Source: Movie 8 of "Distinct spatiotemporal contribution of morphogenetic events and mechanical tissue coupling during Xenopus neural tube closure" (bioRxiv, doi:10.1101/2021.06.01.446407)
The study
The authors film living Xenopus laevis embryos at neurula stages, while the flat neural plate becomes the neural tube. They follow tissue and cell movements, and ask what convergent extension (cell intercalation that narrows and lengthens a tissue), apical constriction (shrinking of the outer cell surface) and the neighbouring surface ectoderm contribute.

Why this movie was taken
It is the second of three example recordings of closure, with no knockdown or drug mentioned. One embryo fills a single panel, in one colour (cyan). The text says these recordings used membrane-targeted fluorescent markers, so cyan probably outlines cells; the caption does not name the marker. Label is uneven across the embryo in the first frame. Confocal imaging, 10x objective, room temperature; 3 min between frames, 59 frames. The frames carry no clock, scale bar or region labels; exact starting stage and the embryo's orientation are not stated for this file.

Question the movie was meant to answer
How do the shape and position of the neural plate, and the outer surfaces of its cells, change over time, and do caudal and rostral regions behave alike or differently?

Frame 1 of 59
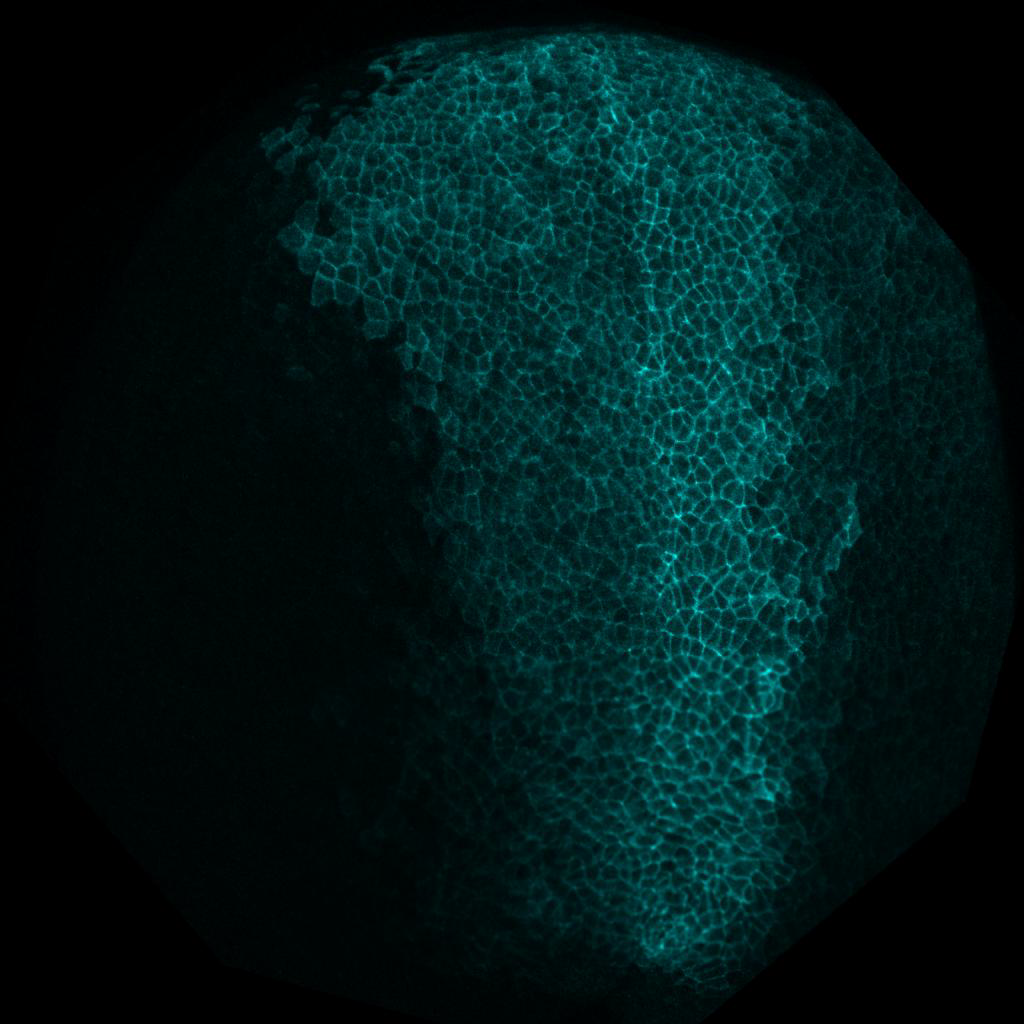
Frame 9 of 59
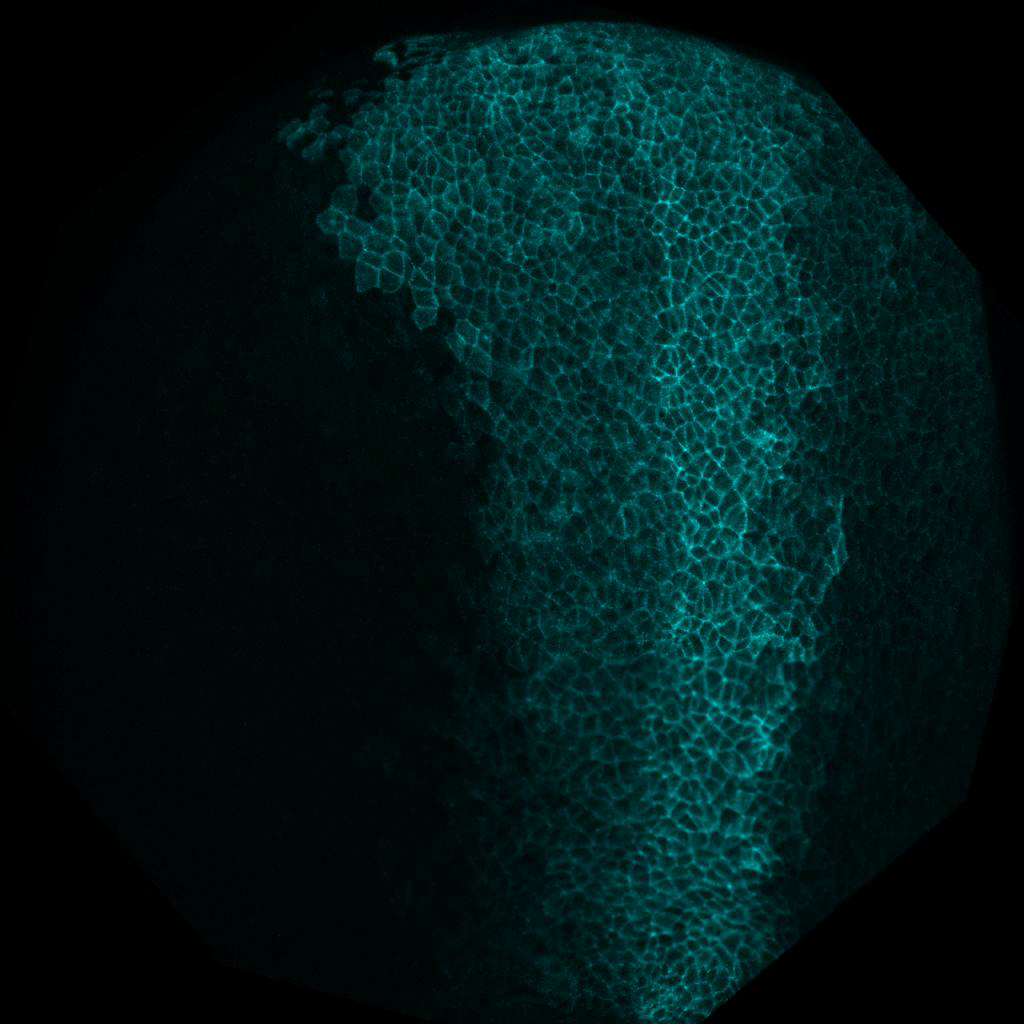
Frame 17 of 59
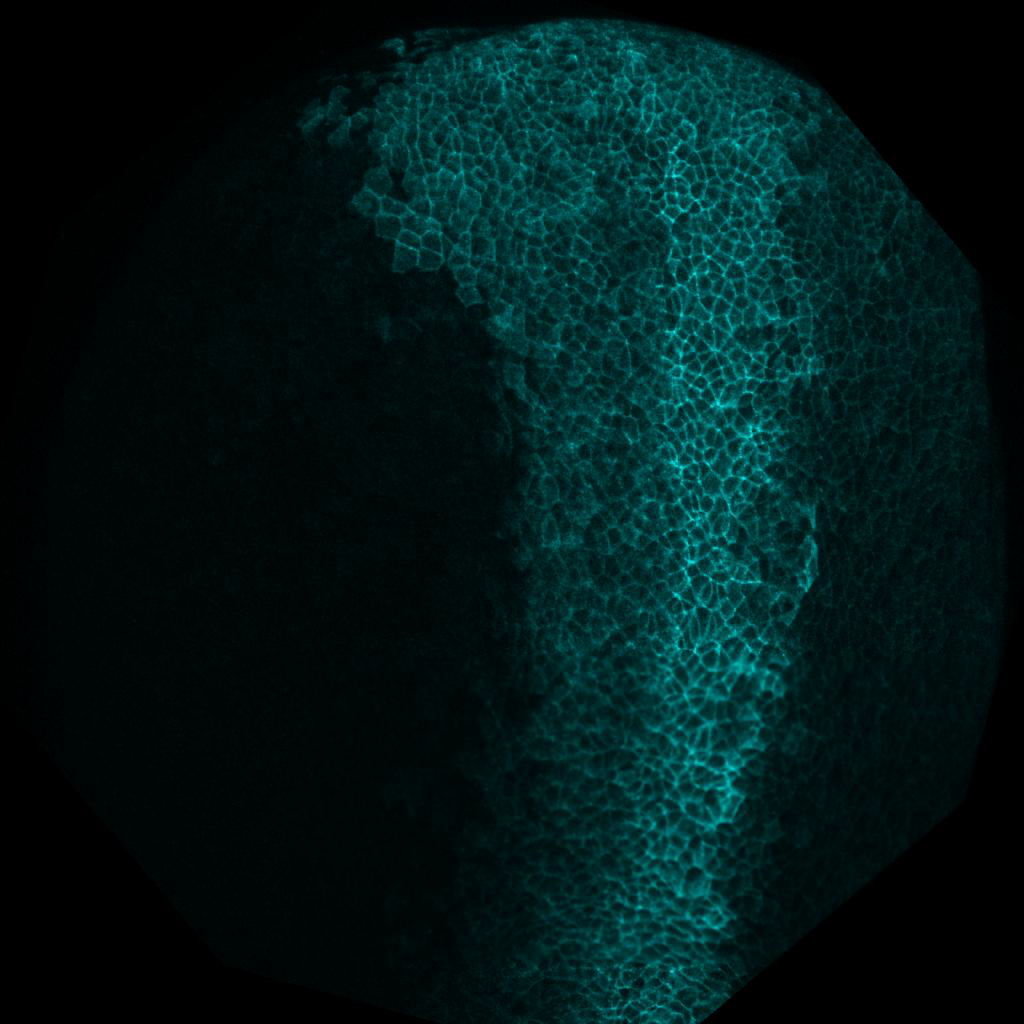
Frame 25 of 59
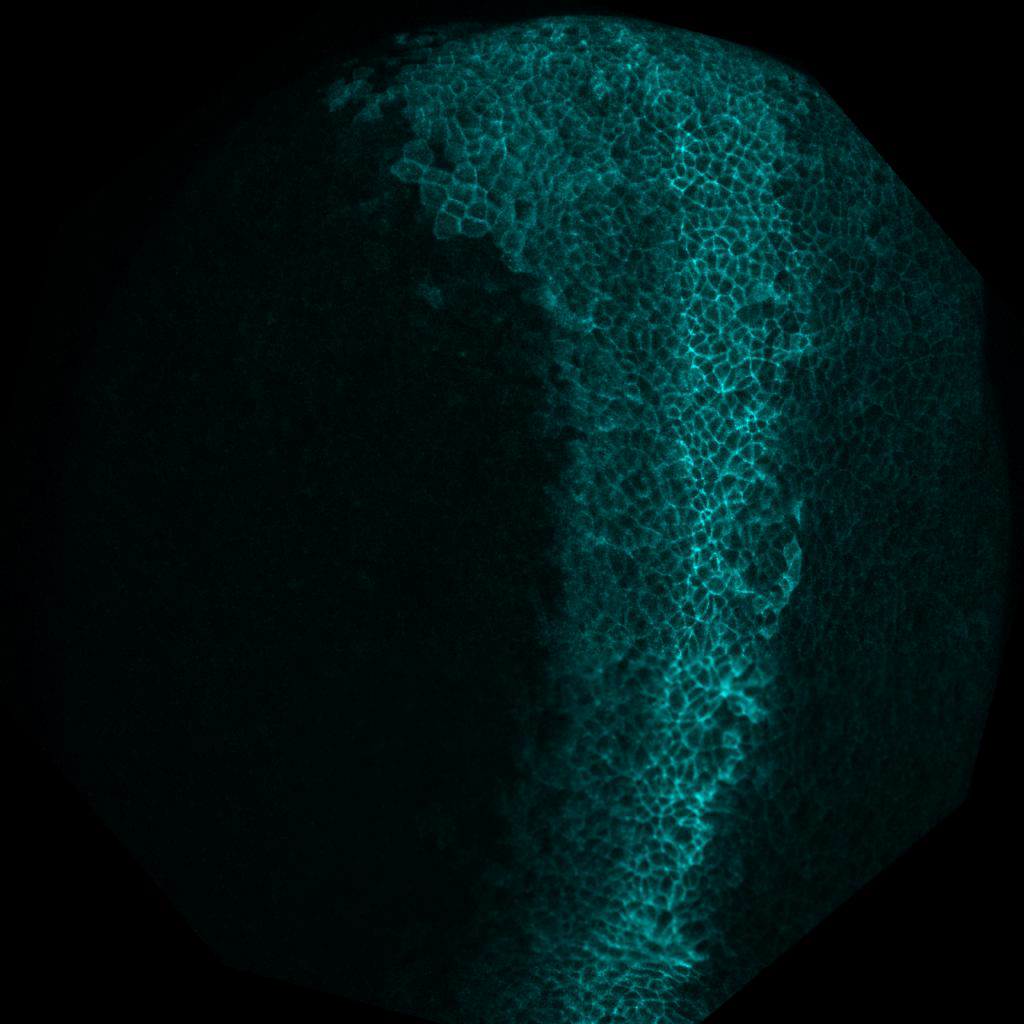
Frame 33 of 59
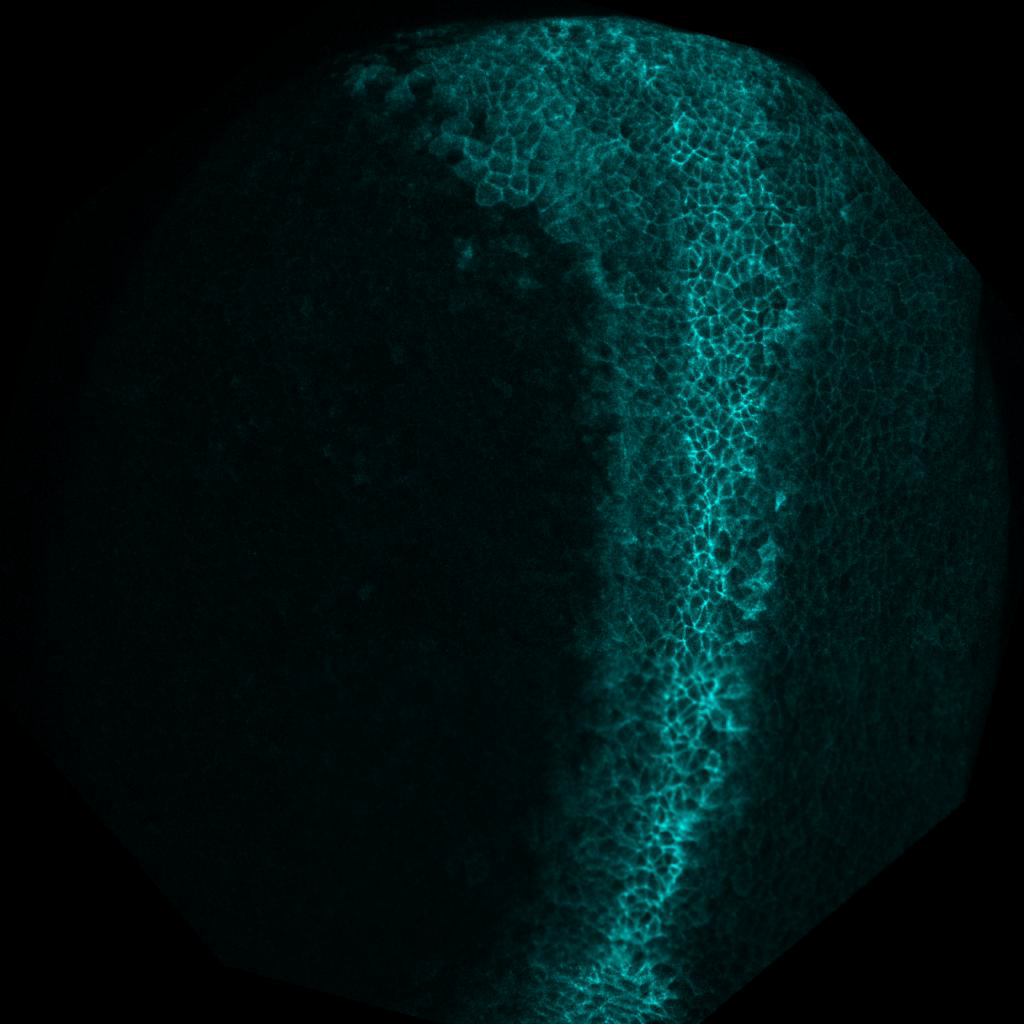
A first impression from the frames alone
Mid-length closing speed stays nearly steady while the mode of narrowing changes. The notes' measurements indicate similar absolute narrowing per interval from early convergent extension through later loss of exposed area, with a slowdown near the end. Rostral approach instead speeds up. A steady boundary speed across two different plate behaviours suggests either a smooth handover between force generators or a speed limit set by resisting ectoderm or underlying tissue. Projection of a curved, rolling embryo could produce part of the steadiness.

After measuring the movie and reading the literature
Neural plate closes steadily while its machinery changes
In one of three normal frog embryos measured, the middle of the neural plate narrows at nearly the same speed for over two hours while narrowing switches gradually from being matched by lengthening to being matched by loss of exposed surface; the other two embryos speed up by roughly a third to a half or more.

First, what was not tested or came out against. Steady speed holds in 1 of 3 control embryos. No true surface was available, only a sphere. No neighbour exchange, actin or force was measured, so causes are inferred.

A neural plate can narrow because cells change places, making the tissue longer and thinner, or because cells shrink their outer faces. The authors describe successive phases. The first reader noticed that mid-plate closing speed seems unchanged across them.

In Movie 8 that is right. Margins followed as material lines give a width falling from 381 to 46 px over frames 1-47, almost linearly, at 6.8 to 8.5 px/frame; speed then collapses as the folds meet. A spherical correction changes speeds by under 10%. The late rise is about 15%. It is not uniform: late/early speed runs from 1.82 rostrally to 0.80 caudally, and 9 of 13 mid levels are within 25% of steady. Part of the flatness is being in the middle of this gradient.

Beneath the boundary the mode changes. Narrowing is first wholly matched by lengthening, and by frames 33-41 about nine-tenths by projected area loss. The change is a crossfade: in 24 of 24 small patches, lengthening stays above half its earlier rate after sustained area loss begins. That is one embryo, and patches contain several cells.

Movie 9 repeats the handover but accelerates by 35-60%. Movie 7 accelerates by 30-60%, and area loss already exceeds lengthening at the start. In the one Shroom3-depleted embryo, speed falls by about 40-70%, as expected if no strong replacement arrives. However, that recording has a jump, late area loss still exceeds lengthening, and published shroom3 mutants keep posterior constriction (PMC9010020).

I favour a gradual handover whose sum happens to be level here. A speed cap from resisting tissue is less likely because levels and embryos reach different speeds, but it was not tested. Groove formation probably inflates late area loss.

The source covers much of this. Fig. 4B shows these margins without speeds; Fig. 4C shows gradual area loss; Fig. 4G and 5D plot related lengths and velocities, including a 1.3-fold ectoderm rise. Fig. 4F shows a sharper switch in another recording, against overlap. The published version (PMC9340557) plots closure rates in a supplement I could not view. What is left is modest: in one embryo, boundary speed is a poor guide to which mode is operating, and tissue-level lengthening outlasts the start of area loss. Surface-corrected single-cell tracking in several controls would settle it.

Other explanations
1. Speed limit set by resisting ectoderm or underlying mesoderm. For: near-constant speed; raising ectoderm contractility slows closure; mesoderm defects slow boundary cells (PMC9868421). Against: rostral levels reach 1.8 times their early speed in the same embryo; 2 of 2 other controls accelerate; ectoderm moves faster on ATP uncaging in the plate (Fig. 5K). The needed test, resistance changed while margin speed is measured in each phase, was not run. About 0.15.
2. Averaging across an axial gradient plus projection. For: ratios run from 1.82 to 0.80 along the axis; only a sphere, not the true folded surface, was tested. Against: 9 of 13 mid levels are individually near-steady; sphere correction changes speeds under 10%. About 0.17 for a major contribution. Hidden area in the groove probably adds to late area loss; surface data needed.
3. Label edge is not the tissue margin. Against: edges converge on the seam and resemble the authors' margins in Fig. 4B. About 0.03.
4. One unchanged process. Against: area loss goes from zero to 6-9%/frame. About 0.05.

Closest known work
Nearest: PMC9340557 (opened in passages), published version of the source. Same: two-phase closure, NTC rate by phase, Shroom3 loss spoiling phase two, ectoderm velocity rising. Differs: says neighbour exchange ceases when AC starts, and calls the speed rise dramatic. Left as new: mid-plate margin speed staying level in 1 of 3 controls, with the lengthening/area-loss crossover measured on the same tissue.
PMC9868421 (opened in passages): plate width over time and boundary velocity after mesoderm defect; phases not compared in passages read.
PMC9010020 (opened in passages): regional cell area and actin in X. tropicalis; most posterior shroom3 cells still constrict strongly, which weakens my use of the Shroom3 movie as a no-constriction control.
PMC5106510 (opened in passages): vertex model of gap distance over time; sharp drops and plateaus, no such handover in passages read.
PMC8126771 (abstract opening only): mouse hindbrain gap closure.
Christodoulou and Skourides 2015, cited for faster fold displacement in AC: not found, not read.

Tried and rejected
First edge detector lost margins at rows 250, 350 and 700-850; replaced by material tracking. Movie 7 frames 1-21 excluded for startup motion and a jump. Movie 9 and 7 margins were hand-read at one frame and tracked both ways; early margins are jagged. Exponential narrowing rejected for Movie 8. A roughly constant fractional rate in the Shroom3 movie was my first reading; dropped because another row selection shows it falling. 'Spatial averaging alone makes the overlap' was tested at about 60 px and not supported. Movie 7 legend says 3 min per frame but Fig. 4A stamps about 130 min for 130 frames, so only within-movie ratios are compared.

